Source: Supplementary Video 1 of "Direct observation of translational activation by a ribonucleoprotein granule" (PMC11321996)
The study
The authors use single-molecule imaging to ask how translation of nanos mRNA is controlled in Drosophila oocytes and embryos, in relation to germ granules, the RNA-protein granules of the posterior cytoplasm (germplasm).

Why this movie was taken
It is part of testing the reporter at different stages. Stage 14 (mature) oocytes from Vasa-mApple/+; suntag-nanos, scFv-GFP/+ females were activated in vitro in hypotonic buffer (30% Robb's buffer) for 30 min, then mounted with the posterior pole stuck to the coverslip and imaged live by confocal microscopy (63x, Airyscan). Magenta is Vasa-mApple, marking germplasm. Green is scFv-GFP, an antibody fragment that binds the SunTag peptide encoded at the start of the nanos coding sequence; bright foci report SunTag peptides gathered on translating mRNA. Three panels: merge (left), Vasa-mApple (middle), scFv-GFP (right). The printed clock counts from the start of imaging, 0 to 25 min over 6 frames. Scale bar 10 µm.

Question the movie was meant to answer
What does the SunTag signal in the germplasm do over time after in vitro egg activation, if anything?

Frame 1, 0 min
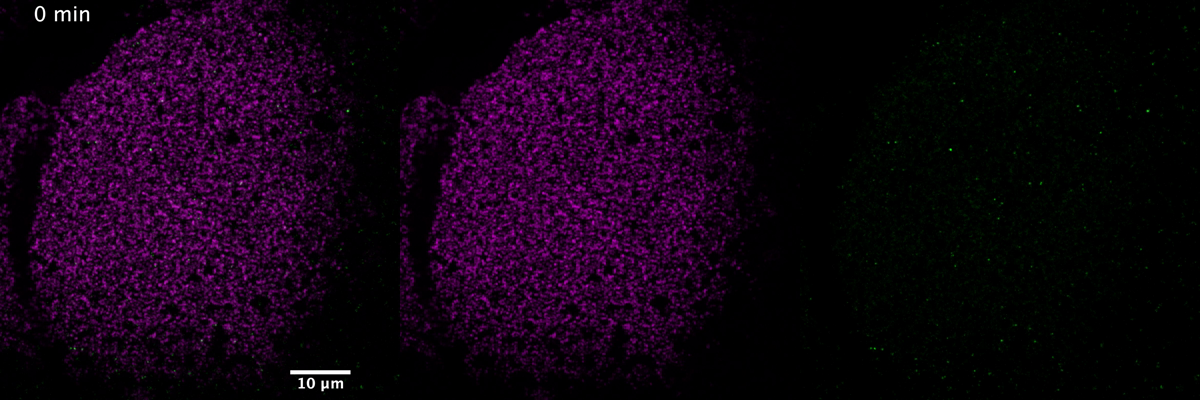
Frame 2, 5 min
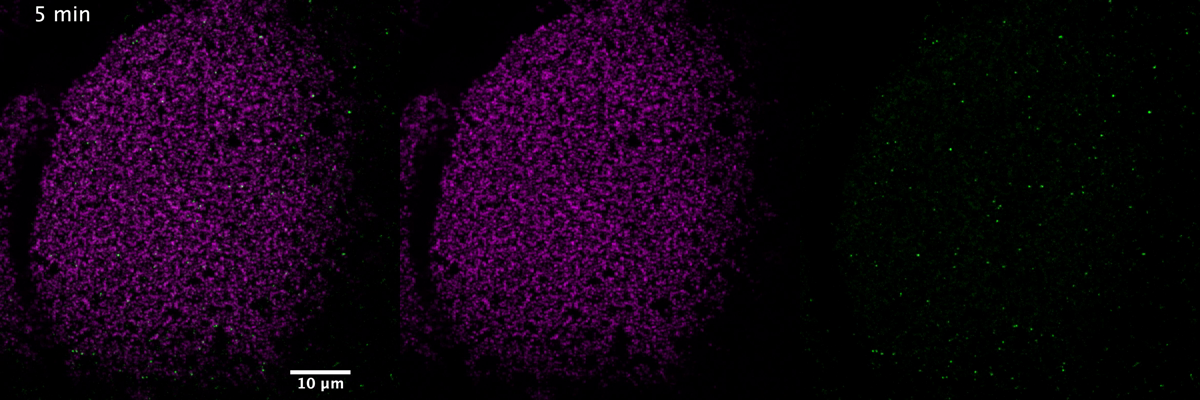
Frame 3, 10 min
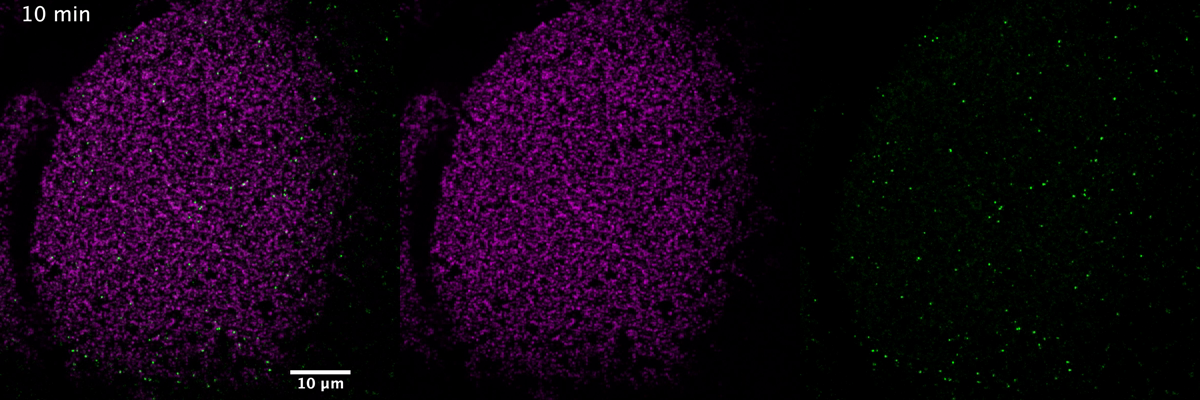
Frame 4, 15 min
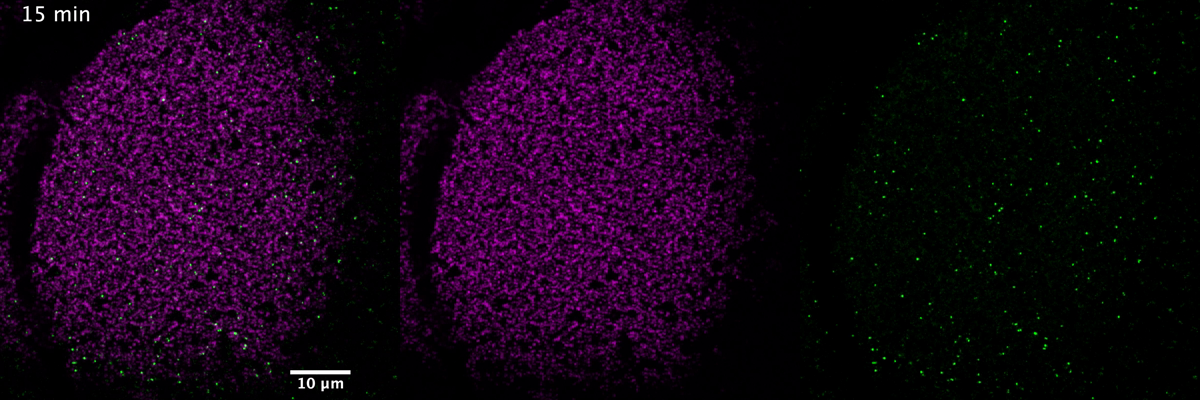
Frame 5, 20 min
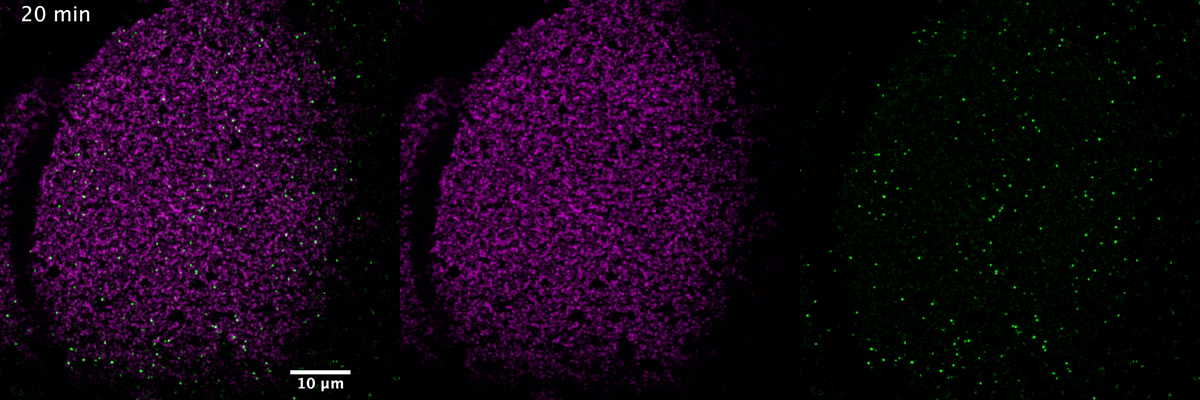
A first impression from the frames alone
SunTag foci also multiply where Vasa is sparse or absent. Frames: scFv-GFP foci increase in the Vasa-poor cytoplasm next to the germplasm as well as among the granules, with a similar time course. Notes: the fold rise is similar, though the density is lower outside. Known: unlocalised nanos is repressed by Glorund in late oocytes and by Smaug in embryos. Inference: activation may open a short window in which one repression system is weakening before the other is in place, so nanos translation would briefly not depend on granules. Sparse germplasm above or below the section, or scFv-GFP clusters, could also explain part of it.

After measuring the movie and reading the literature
Protein-making spots also increase beside germ plasm
In one fly egg activated in a dish, spots from a protein-synthesis reporter multiply beside the germ plasm as well as in it; the bright ones near the edge nearly all lie by germ granules, and the few bright ones farther away hint at, but cannot prove, translation away from granules.

What cannot be tested comes first: the movie has no mRNA channel, no inhibitor, no depth and no second egg. It can show where reporter spots appear, not why.

When a fly egg is activated, dormant maternal mRNAs start to be translated. The source paper shows this for nanos in the germ plasm. The first reader saw spots multiply beside it too, and suggested a gap between two repressors, Glorund and Smaug.

The rise outside is real in this egg. More than about 5 µm beyond the right Vasa border, spots go from 7 to 26; in the core, 40 to 160. It survives redrawing the border in each frame, although Vasa brightens and its edge shifts outward, so some settling is mixed in. Whether the fold differs from the core is unresolved (p 0.12 and 0.88).

Outside spots fall into two groups. Near the edge, 26 of 27 bright spots in the last frame have Vasa within 2 pixels, against about half of the pixels there, and they are as bright as core spots. Ordinary germ-plasm translation at a sparse edge explains these best. Against that, they are re-found less often than core spots, and the local Vasa test is significant in only one of three frames at the lower margin.

Farther out, spots are dimmer and broader. Only 29 of 71 reappear within 3 pixels, against 385 of 480 in the core, but 60 of 71 do within 8 pixels, where chance is 36%. They may be moving rather than vanishing. The authors told reviewers that finished protein makes dim spots that spread into the soma. That cannot be everything, because single proteins are 5-10 times dimmer than polysomes, and these spots have about half the core brightness. In the last frame 7 are bright and 0 of 7 sit by Vasa. Defocused, loosely held or truly off-granule translation all remain possible.

Off-granule translation is itself known: in embryos, germ-plasm mRNAs away from granules are translated at a lower, non-zero rate, and soma at 1-2%. The source prints this egg with spots beyond the border in Fig. 2e but describes germ plasm only. SunTag-bicoid is the nearest other opened case. What is left as new is a count from one egg.

Verdict: observation confirmed; the repressor-gap cause cannot be judged from this movie.

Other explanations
1. Some unlocalised nanos is translated just after activation (first reader's idea without the mechanism): about 20%. For: bright far foci rise 1 to 7, 0 of 7 by Vasa in that plane, slow movement, comparable fold. In embryos about 10-20% of germplasm mRNAs more than 400 nm from a granule are translated (read from the plot in Fig. 4c), so off-granule translation near germplasm is already on record. Against: 7 foci, one egg, no mRNA. The repressor-gap mechanism (Glorund to Smaug) is untested; about 8%.
2. Focus, settling or expression artefact alone: about 10%. For: Vasa +19% core and +58% low, edge moves outward, core green background doubles. Against: core foci at threshold 60 rise 8.5-fold; redrawn borders do not remove the rise.
3. scFv-GFP clusters: about 5%. Against: msGFP2 greatly reduces aggregation, 80-90% of bright foci carry mRNA, but that was tested in embryo germplasm.
4. Vasa granules above or below the plane under the far foci: not excluded, about 5% as the sole cause; no z-stack.

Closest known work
Nearest: PMC11321996 (opened; source). Same movie and foci; it describes only the germplasm rise, and in its peer review file explains dim soma spots as diffused mature protein. Left as new: only the count of the rise outside.
PMC13728150 (opened in passages): SunTag-bicoid begins translation after in vitro activation, with protein at the anterior and not the posterior. Differs: bicoid, fixed samples, P-body release.
PMC9262583 (opened in passages): Glorund with dFMRP represses nanos in late oocytes, Smaug acts in embryos through a different element; about 50% of nos is on polysomes though 4% is localised. Differs: no activation series in passages read.
PMC6328254 (opened in passages): sequential repressors of pgc in oogenesis. Differs: other mRNA and stage.
Search results only, not opened: PMC5449181, PMC5826265, PMC4053848, PMC7196074.
No result seen in the searches reports nanos translation outside germplasm after in vitro activation.

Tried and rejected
Noise or compression: rejected. Drift and bleaching: <=4 px, Vasa rises. Moving border as sole cause: rejected by redrawing it per frame. Low re-finding as a mere effect of dimness: rejected (bright far foci 5 of 12 vs 146 of 173, Fisher p 0.002). My own first wording 'short-lived' for far foci: withdrawn, since 60 of 71 are re-found within 8 px, though chance is 36%. A lower fold outside at high threshold: not significant. All outside foci on in-plane Vasa: false beyond 30 px. Pooled Vasa test in the low zone: weakened by the per-frame test. Videos 2 and 5: cannot test activation; my Vasa-distance measure on Video 2 was not used because it includes the printed clock.

